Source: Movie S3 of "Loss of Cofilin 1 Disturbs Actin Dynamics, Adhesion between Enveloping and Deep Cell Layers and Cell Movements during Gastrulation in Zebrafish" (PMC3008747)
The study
The authors use antisense morpholinos to knock down cofilin 1 (cfl1), an actin-filament-severing protein, in zebrafish embryos, and test what it does in actin organisation, adhesion between cell layers and cell movements during gastrulation.

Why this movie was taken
It is the control for the cell protrusion assay. A wild-type embryo injected with a standard control morpholino (StdMO) was dechorionated, mounted in low-melting agarose and filmed from the lateral side, at the margin of the involuting lateral (mesendodermal) cells, between 75% and 90% epiboly. Single panel, differential interference contrast (DIC), 40x water-immersion objective; greyscale, no fluorescent marker. The animal pole is toward the top. The recording is stated as 15 min; the methods give 15 s intervals, but the file has about 91 distinct frames, which would fit about 10 s, so the interval is unsure. There is no printed clock or scale bar.

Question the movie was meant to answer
Do involuting lateral cells in a control embryo form pseudopods, how many per cell, and how do the cells move and change shape?

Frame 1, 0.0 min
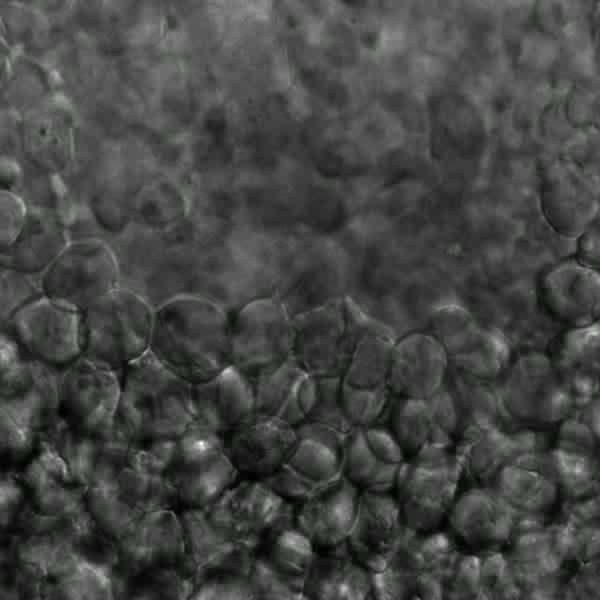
The involuting mesendoderm of a late zebrafish gastrula is meeting a cell-free or out-of-focus region toward the animal pole, at what is probably its advancing margin. Once internalised at the blastoderm margin, lateral mesendodermal cells are known to move between the overlying epiblast and the yolk syncytial layer, first toward the animal pole and later converging dorsally. They travel as a loose population, gripping neighbours and substrate through cadherins and matrix receptors. Actin polymerisation pushes out lamellipodia and filopodia, whereas blebs form when pressure lifts membrane off the cortex. Cofilin 1 severs old filaments, recycling actin and limiting cortical build-up; this control embryo keeps normal cofilin, so it sets the baseline for pseudopod number, shape change and movement.

At the start, the front cells are mostly rounded and smooth-edged, flattening where they press together, which suggests cortical tension balanced against moderate adhesion. Their free surfaces bulge toward the open side, and few carry obvious protrusions: one cell near the middle of the front tapers to a point, and a fine process lies beside a neighbour. Behind them, cells are packed in overlapping layers. DIC shows outlines rather than actin, and thin lamellae could be missed; one frame cannot yet reveal movement.

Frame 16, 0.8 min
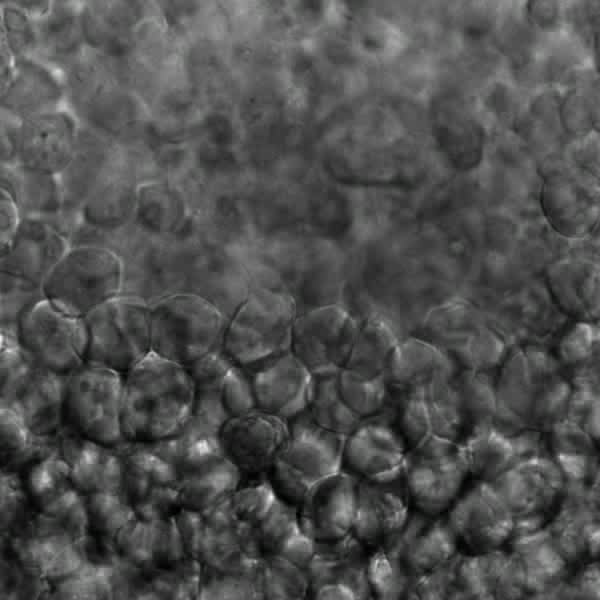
Control front cells make protrusions that turn over within tens of seconds, while the front itself barely advances. The tapered cell near the middle of the front lengthens its point into a thin process toward the animal pole by about 0.4–0.6 min. By 0.8 min the process is gone and the cell's free edge is blunt. Such a process probably grows by actin assembly and withdraws as filaments are disassembled and the cortex contracts, turnover that cofilin would support, although DIC cannot show this.

Two cells away, another front cell skews to a pointed corner, then ends with a broader bulge toward the animal pole and a faint fine line beyond it, possibly a filopodium. A gap has opened between it and the cell on its other side, so contacts seem to loosen and reform without the row breaking up.

Cells deeper in the layer look sharper and rounder, and a large cell outline appears beyond the front; a slight focus shift could explain both, and part of the process's disappearance.

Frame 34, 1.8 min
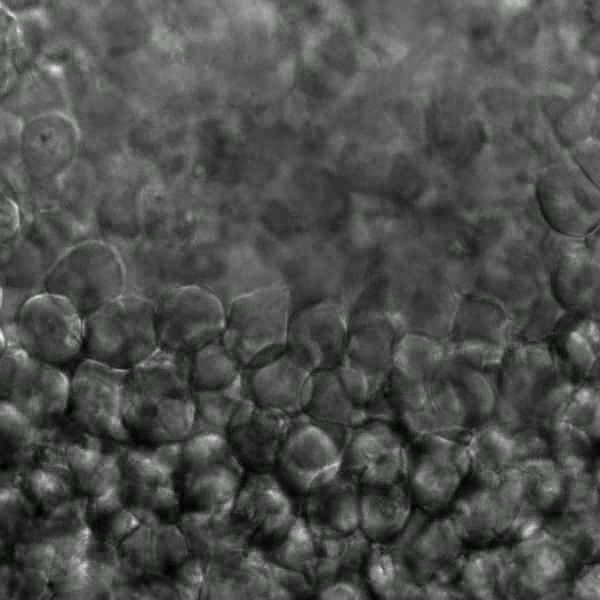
Control front cells keep remodelling one by one without carrying the front forward, which fits protrusion competing with cortical tension and neighbour contacts. The cell that ended with a broad bulge loses its rounded outline and by 1.8 min has a nearly straight, slanting free edge drawn to a corner toward the animal pole. Its fine line is no longer visible; actin assembly at that corner probably builds a broad pseudopod. The neighbour across the gap does the reverse: its free edge is uneven at 1.0–1.3 min, then rounds into a smooth dome, as if the cortex had retracted a small protrusion. The two cells now touch, so that gap was transient.

Just behind them, a second-row cell keeps its pointed tip wedged between two front cells, while the next cell's rounded top becomes angular against its neighbours, suggesting adhesion and packing. A small cell becomes clear beneath the closed gap; it may be moving in, but a focus change could also reveal it.

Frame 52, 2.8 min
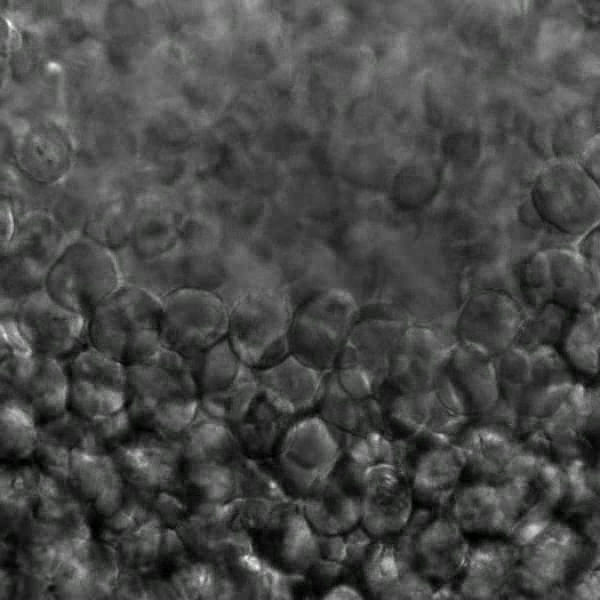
Control front cells continue to swap shapes with little net advance, and the broad pseudopod proves short-lived. Its cell keeps the slanting edge and animal-pole corner at 2.0 min, then draws them in and is nearly domed by 2.5–2.8 min. Cortical contraction with filament disassembly probably drives this. Meanwhile the neighbour on the side away from the former gap extends and broadens its free edge toward the animal pole as a smooth bulge; DIC cannot tell whether actin assembly or pressure pushes it.

The small second-row cell beneath the closed gap changes from round to elongated, tapering between two front cells, which strengthens the idea that it is wedging in, though its tip has not clearly reached the free edge. Nearby, another second-row cell loses its concave top and sharp corners and rounds up, as if tension had won over adhesion there.

Beyond the front, a round cell comes into view, possibly only by focus.

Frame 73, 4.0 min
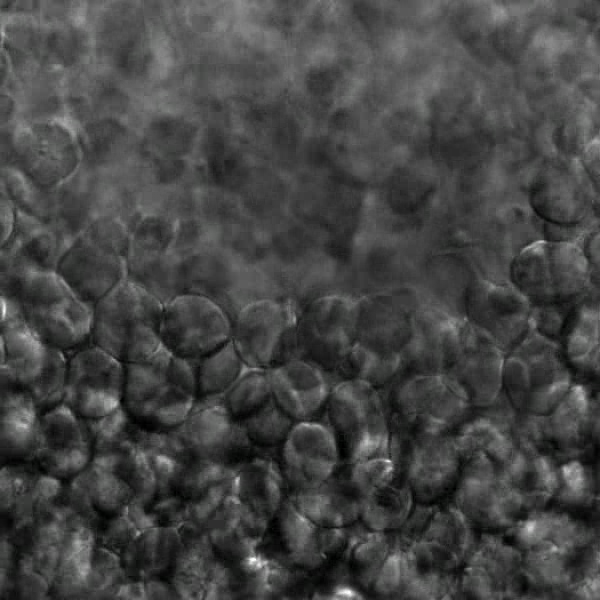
Control front cells now put out both slender and broad protrusions while most of the row stays put; only the cell just ahead of one end edges toward the animal pole, by about a fifth of its diameter. The clearest slender process belongs to a front cell beside that taller cluster. The cell was round at 2.8 min, but from about 3.4 min its free side becomes concave and its apex draws into a thin process toward the animal pole, still present at 4.0 min. The process lies along the flank of the cell ahead, whose own sharp edge already occupied part of that line at 3.0–3.3 min, so its full length is uncertain. Local actin assembly probably drives it. The concave flank suggests tension, and the neighbour's surface is the likely grip, although adhesion itself is not visible.

Near the middle, two adjacent cells bring their free edges into one broad, nearly flat front by 3.8 min, whereas the next cell narrows toward its base. A front cell farther along tapers against its neighbour, but other cells stay domed, so protrusion is not synchronised.

The small wedging cell still lies in the second row, so intercalation remains unproven. Deeper cells sharpen together around 3.4 min, which is probably a focus change, so their apparent rounding is weak evidence of shape change.

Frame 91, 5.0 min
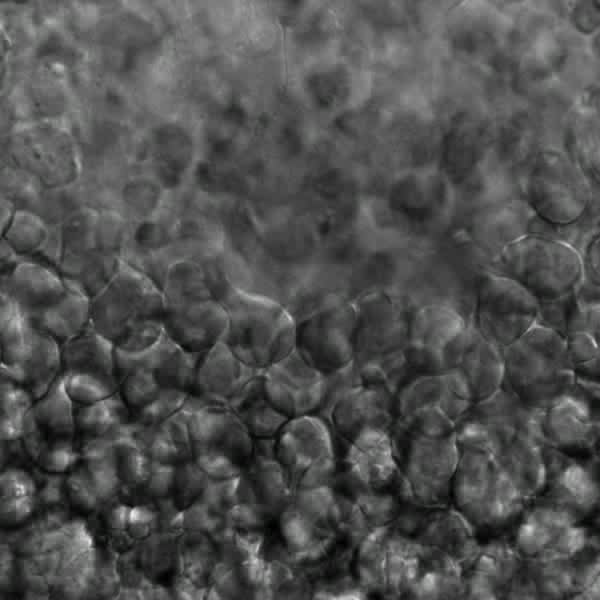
Control front cells at one end of the row start to move toward the animal pole, and their protrusions lead. The thin process beside the taller cluster is not simply withdrawn: its base widens, and by 5.0 min the cell is triangular with its apex where the process stood, while the cell body has followed by about a seventh of its diameter. That order fits actin-driven protrusion, grip on the neighbour ahead and contraction behind, though no molecule is visible.

The adjacent domed cell pushes out a small, smooth, hemispherical bump at 4.2 min. It appears from one image to the next with the old cell edge still visible beneath, and merges into the outline by 4.5 min. This looks like a bleb, a pressure-driven protrusion that these progenitors are known to make alongside lamellipodia and filopodia (PMC2994655). A larger rounded lobe stands on the same side at 5.0 min, although an overlapping cell could look the same.

Near the middle of the row, a compact front cell spreads a broad, sharp free edge from 4.7 min, which by 5.0 min slopes up toward the lobed neighbour, probably as an actin-built pseudopod. In the second row, the small wedging cell draws out a tip between two front cells without changing row.

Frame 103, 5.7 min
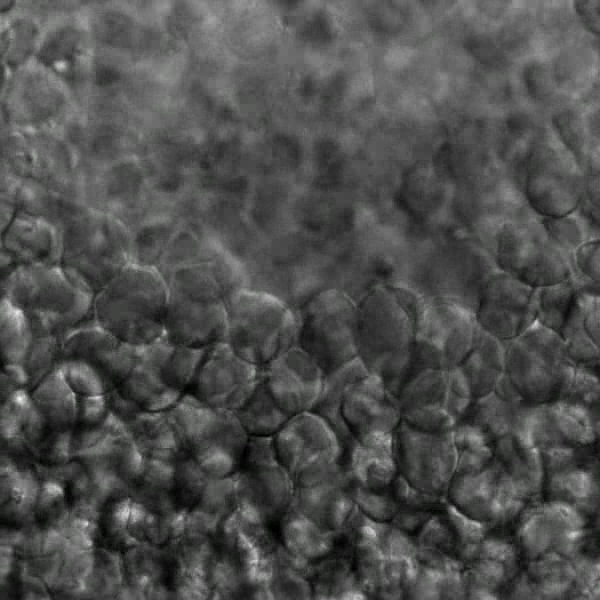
Control front cells hold their protrusions and one end of the row keeps creeping toward the animal pole. The broad pseudopod near the middle of the row still slopes up to its neighbour as a sharp edge at 5.7 min, only more convex than at 5.0 min, so it has now lasted about a minute, probably because actin assembly and cortical tension balance along it.

The triangular cell beside the taller cluster loses its point by 5.5 min, but its free edge stays at the level the point had reached. The body fills out behind it, so the protrusion is consolidated rather than withdrawn. Its neighbour looks two-lobed at 5.2–5.5 min, with its former edge marking the waist. That fits a cell flowing into a bleb-like lobe, though two overlapping cells remain possible. Farther along, a front cell loses its pointed apex and becomes flat-topped, then stands out with its neighbour as a tall, rounded form, partly through focus.

In the second row, a cell that tapered between two front cells loses its tip and widens, which weakens the case for intercalation here. Deeper in the layer, a small lens-shaped bulge steadily enlarges and curves over a neighbour. It could be a bleb-like protrusion or a deformed cell, and DIC cannot separate these.

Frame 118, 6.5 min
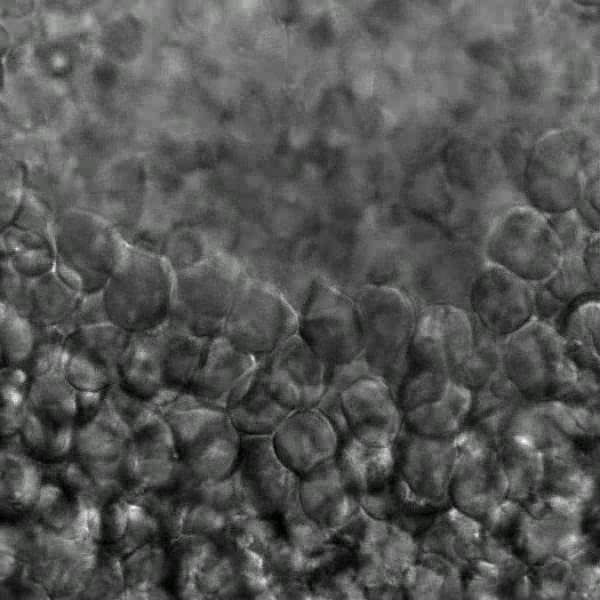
Control front cells extend their free edges further, and one end of the row creeps on toward the animal pole. The mid-row cell's broad free edge, kept through the last interval, rises by about a sixth of a cell diameter and straightens, with a sharp corner against the next cell from about 6.2 min. Its taller neighbour changes from a rounded top to a pointed apex toward the animal pole by 6.3–6.5 min. Actin assembly probably builds these corners while cortical tension and contact straighten the edges between them. The two cells that protruded at 4–5 min are now round and have each moved on by about a tenth of a diameter, so rounding up has not cost them their gain.

Behind them, one second-row cell narrows upward between front cells and another gains a sharp corner, consistent with renewed wedging, although neither enters the front row.

The deeper lens-shaped bulge now appears to be the lower part of an overlapping second-row cell, so my bleb-like reading is weakened. A focus change from about 5.9 min probably explains this and the sharper cells at one end of the row.

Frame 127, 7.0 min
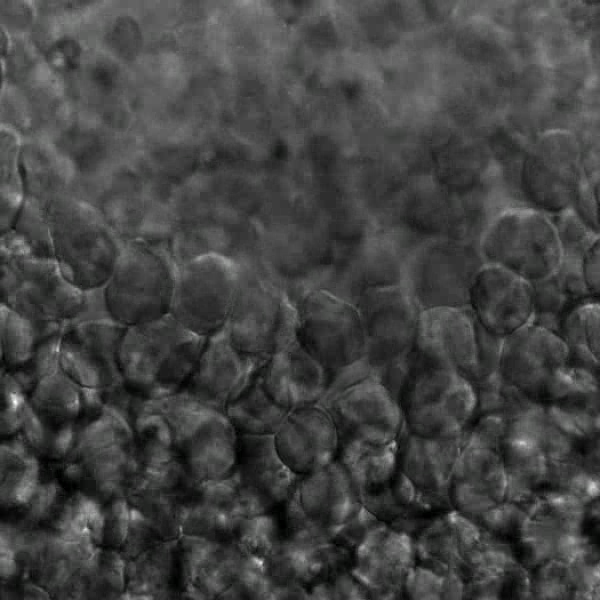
The front corners built in the last interval are now lost or blurred, while the row hardly moves in this half minute. The tall mid-row cell keeps its pointed apex at 6.7 min, then has a lower, rounded top from 6.8 min, probably as actin disassembles and cortical tension draws the edge in. Its neighbour's slanting edge also fades at about 6.8 min. That broad edge had lasted about two minutes, so control protrusions differ widely in lifetime. The next cell along turns from a broad, sloping shape into a compact dome.

A focus change at about 6.7–6.8 min limits this reading: a large round outline appears beyond the front, and two apparent second-row cells resolve into one large outline, probably overlapping cells rather than fusion.

A narrow strip now lies between the two mid-row cells, above the wedging second-row cell. It could be that cell's tip or a neighbour's folded edge, so intercalation remains unproven. Deeper, a flat-topped cell becomes domed by 7.0 min, possibly as its contact relaxes, though focus contributes.

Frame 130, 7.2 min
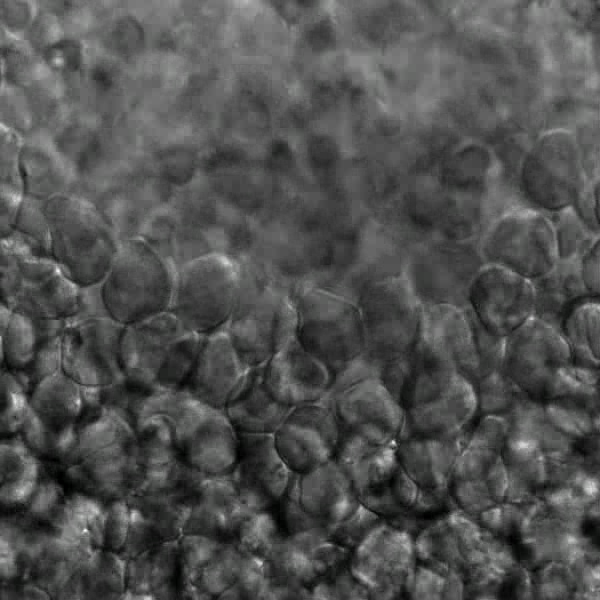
Control front cells are again angular in places, but this stretch contains only one new image, so it shows a single step of about 10 s rather than a course of events. In that step, the mid-row cell that had a rounded top gains a straighter, slanting free edge. Its neighbour, flat-topped before, reaches farther toward the animal pole and ends in a corner. Renewed actin assembly could build this corner within such a time, with cortical tension straightening the edge beside it, but a small change of optical plane through the same cells could look similar. The row does not measurably move.

In the second row, the large outline again shows a rounded cell beside a darker one, supporting overlap rather than fusion. A nearby cell tapers more clearly between front cells, consistent with wedging. The narrow mid-row strip persists with a smoother rim, but its parent cell remains uncertain, so intercalation is still unproven.

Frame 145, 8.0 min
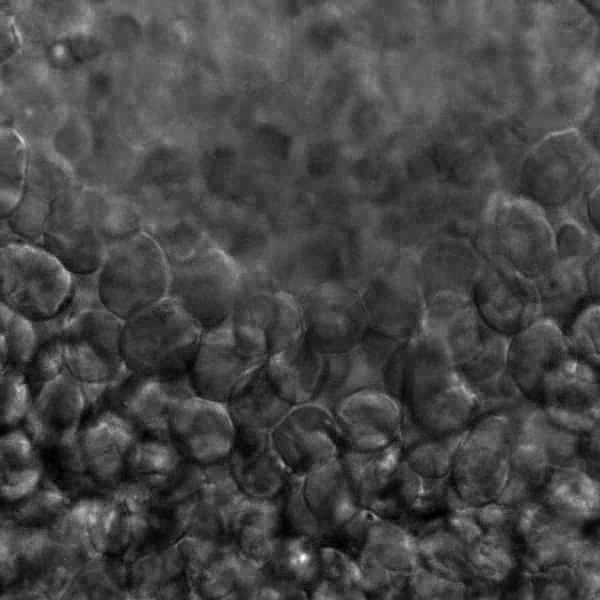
Control cells mostly round up over this interval, while cells at one end of the row creep toward the animal pole by up to about a sixth of a diameter. The mid-row cell loses its straight, slanting free edge from about 7.6 min and looks round by 8.0 min. Its neighbour's animal-pole corner is already a dome by 7.3 min. Cortical tension with filament disassembly could withdraw these edges, but front cells blur progressively as focus drifts, so the last part of this rounding is uncertain.

The clearer change lies just behind them: an angular second-row cell with a peaked top becomes a smooth, nearly round cell by 7.7 min, and a cell-free space opens between it and the front cells. It probably drew back its tip and loosened contacts, which argues against steady intercalation there.

Beneath two domed front cells that still touch, a rounded cell and its dark neighbour give way to one large, dark, round outline by 7.9 min. The gradual replacement suggests overlapping cells at different depths rather than growth or fusion.

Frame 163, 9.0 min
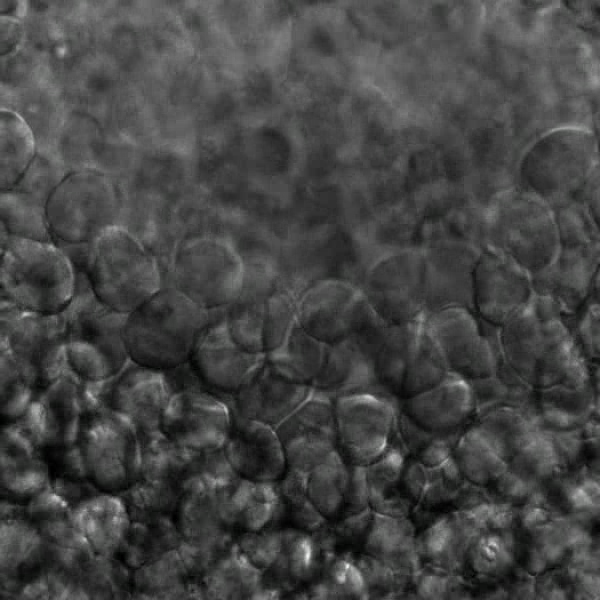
Control front cells now move visibly toward the animal pole, most at one end of the row. The leading cell there, elongated earlier, becomes a sharp circle at about 8.3 min and advances by about a quarter of its diameter by 9.0 min, its rear edge moving with its front. Two front cells behind it, the dark round cell beneath them and a cell at the opposite end each shift about a tenth of a diameter the same way. This is slow collective drift with unequal steps, probably traction on neighbours or substrate by contacts that DIC does not show.

Just behind the front, angular shapes return. The smooth, round second-row cell below the cell-free space becomes flat-topped and narrows away from the front by about 8.7–9.0 min. Its neighbour loses its curved upper side, and a straight, slanting edge takes its place. Cortical tension pulling against renewed adhesive contacts probably straightens these edges, but returning focus contributes.

The mid-row front cell looks broader and higher-domed, and fine lines rise from the junction beside it by 9.0 min. They could be filopodia or folded cell edges; no broad pseudopod is evident there. Farther along, a tall second-row outline resolves into a rounded lower cell and separate cells above, which suggests overlap rather than division.

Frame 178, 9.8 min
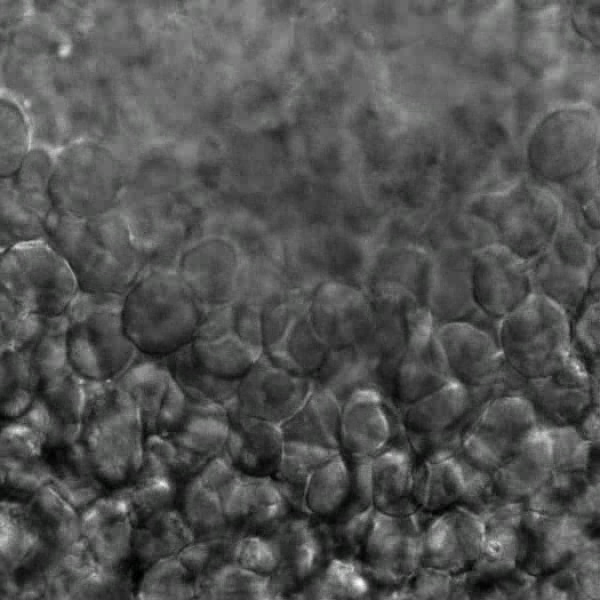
Control cells at one end of the row keep moving toward the animal pole at unequal rates. The leading round cell advances by about a third of its diameter, and the dark round cell behind it by about a quarter, while the two front cells above the dark cell shift by a tenth or so and several deeper cells barely move. Both fast cells stay round with no visible pseudopod, so force may come from neighbours or from protrusions in another plane. The two front cells that touched above the dark cell have parted, and its upper side now fits between them, the start of what could be an intercalation.

Just behind the middle of the row, the flat-topped second-row cell becomes a narrow oval by about 9.4 min, so its straight edge was again brief; cortical tension probably rounded it. Nearby, a slender cell tapers between front cells by 9.7–9.8 min, consistent with wedging, though it does not clearly enter the row. Below the dark cell, a peaked cell becomes an arched lobe around its neighbour, perhaps moulded by contact.

The fine lines at the mid-row junction give way to curved cell outlines, which favours folded edges over filopodia.

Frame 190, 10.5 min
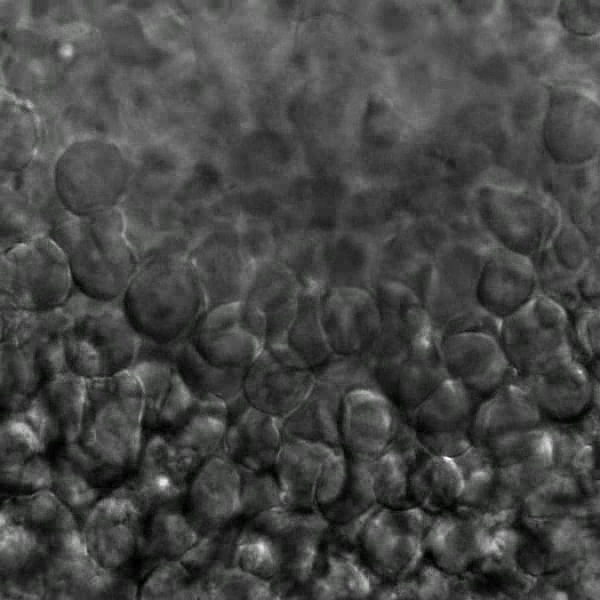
Control cells keep exchanging shapes, and two of them now give good hints of intercalation. The large dark round cell that lay behind the front at 8 min continues toward the animal pole by about a seventh of its diameter without a visible pseudopod. Its upper half lies beside one front cell, while the front cell on its other side fades out of focus, so part of its entry into the row may be a change of depth.

A slender mid-row cell is the other. It lay partly beneath a front cell at 9.8 min, but by 10.4–10.5 min it has a bottle shape, with its narrow neck between two front cells and a tip near the free edge. Actin-driven protrusion and adhesion to the flanking cells probably draw the neck out, but its body stays behind, so it has not joined the row.

Deeper, a cell with straight contacts becomes rounder by 10.2–10.3 min while its neighbour curves around it as a crescent, probably moulded by cortical tension and contact. The arched lobe loses its hooked end, so that shape was brief. Focus shifts from 10.1 min, so the sharper, squared top of the tall cell beside it, and a divided outline becoming one oval, are weak evidence of shape change.

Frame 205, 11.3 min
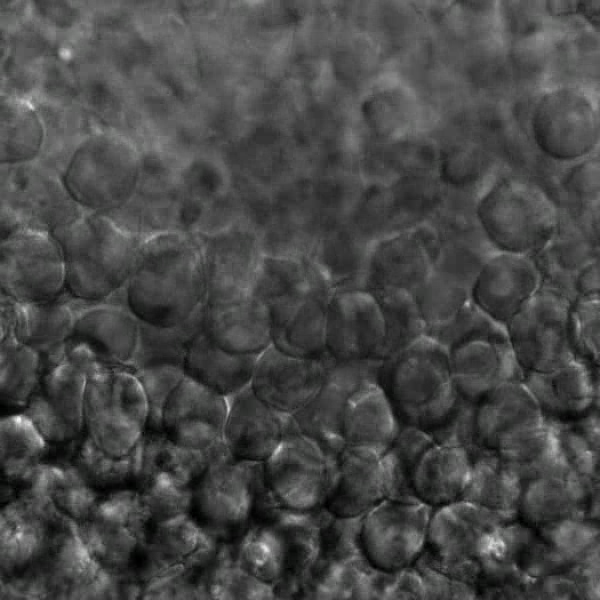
Control cells near one end of the row keep edging toward the animal pole. The large dark cell that came up from behind the front moves by about a fifth of its diameter, and from about 11.0 min a flat ledge spreads beyond its rounded body toward the animal pole. The front cell beside it widens from a narrow, cleft-topped form into a broad, angular one by 11.2–11.3 min. Actin assembly probably spreads both edges, with contact and cortical tension shaping their corners, although the ledge could partly be an overlapping cell. The dark cell's free edge now lies only slightly behind its neighbour's, so it is close to joining the front row.

The bottle-shaped mid-row cell loses its narrow neck, and a broader oval lies in its place by 11.3 min. It may have filled the space between its neighbours or drawn its neck back, so intercalation is still not secure there.

Deeper, cells meet along straighter sides around small, sharp-cornered spaces, consistent with adhesive packing, and the tall squared cell becomes a smooth oval. Focus drifts throughout, so these changes, and the gradual emergence of an angular cell beyond the middle of the row, may partly reflect a different depth.

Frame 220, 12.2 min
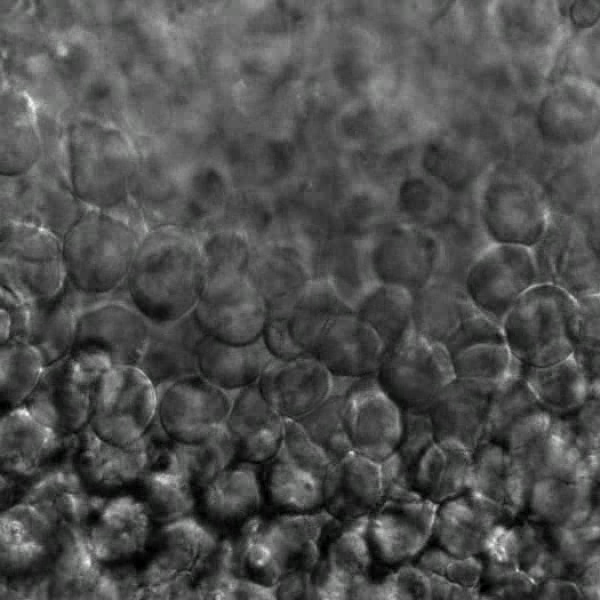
Control cells mostly round up over this interval, so the sharp-cornered packing at 11.3 min was also temporary. Behind the front, the tall oval cell broadens steadily, and its angular neighbour becomes nearly circular by 12.0–12.2 min as the pointed space at its corner disappears. Cortical tension probably wins over adhesion as contacts loosen, though focus drifts from about 11.8 min. At the front, the broad angular cell also becomes rounded, while the large cell ahead of it gains straighter sides without clearly advancing.

A fine process appears above the tall oval cell at 11.8 min, reaches into the space beside a second-row cell and changes its bend through 12.2 min. It is probably a filopodium built by bundled actin, but its base is unclear and a folded cell edge could look similar.

Farther along, a rounded second-row cell draws up to a peak between front cells, consistent with renewed wedging, although overlap prevents proof of intercalation.

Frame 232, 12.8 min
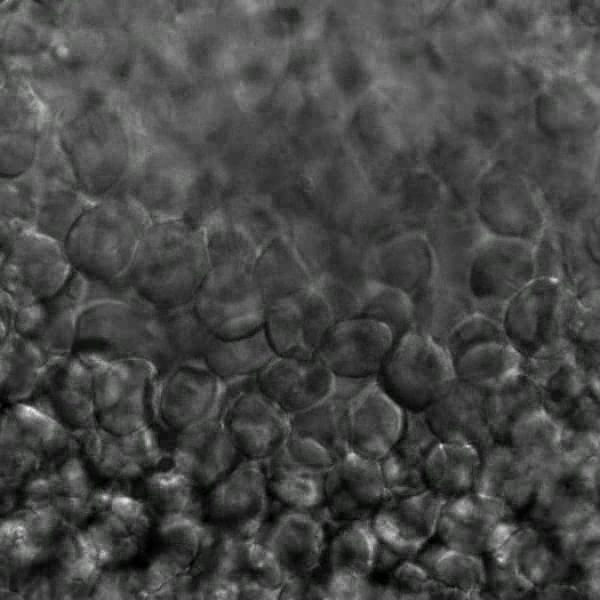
Control cells swing back from rounding to angular shapes in places, but a focus change runs through the whole interval, so only gradual changes deserve weight. Behind the front, the cell that had become nearly circular flattens its top and straightens or slightly indents one flank from 12.4 to 12.8 min, while a narrow strip becomes visible between it and the next cell. Contact and uneven cortical tension probably mould that flank; the strip could be a thin protrusion or simply the cell's edge at another depth. The fine process above these cells is gone by 12.4 min, which fits a short-lived filopodium but equally loss of focus.

In the middle of the row, a tapered cell with its apex toward the animal pole becomes clear by 12.7–12.8 min. Actin assembly could draw out this point, although focus may merely reveal it. Farther along, the peaked second-row cell loses its tip and rounds up, so its wedging again fails to complete. At one end of the row, the dark cell and the front cell beside it advance together by about a seventh of a diameter, their rear edges moving too, while the opposite end holds position.

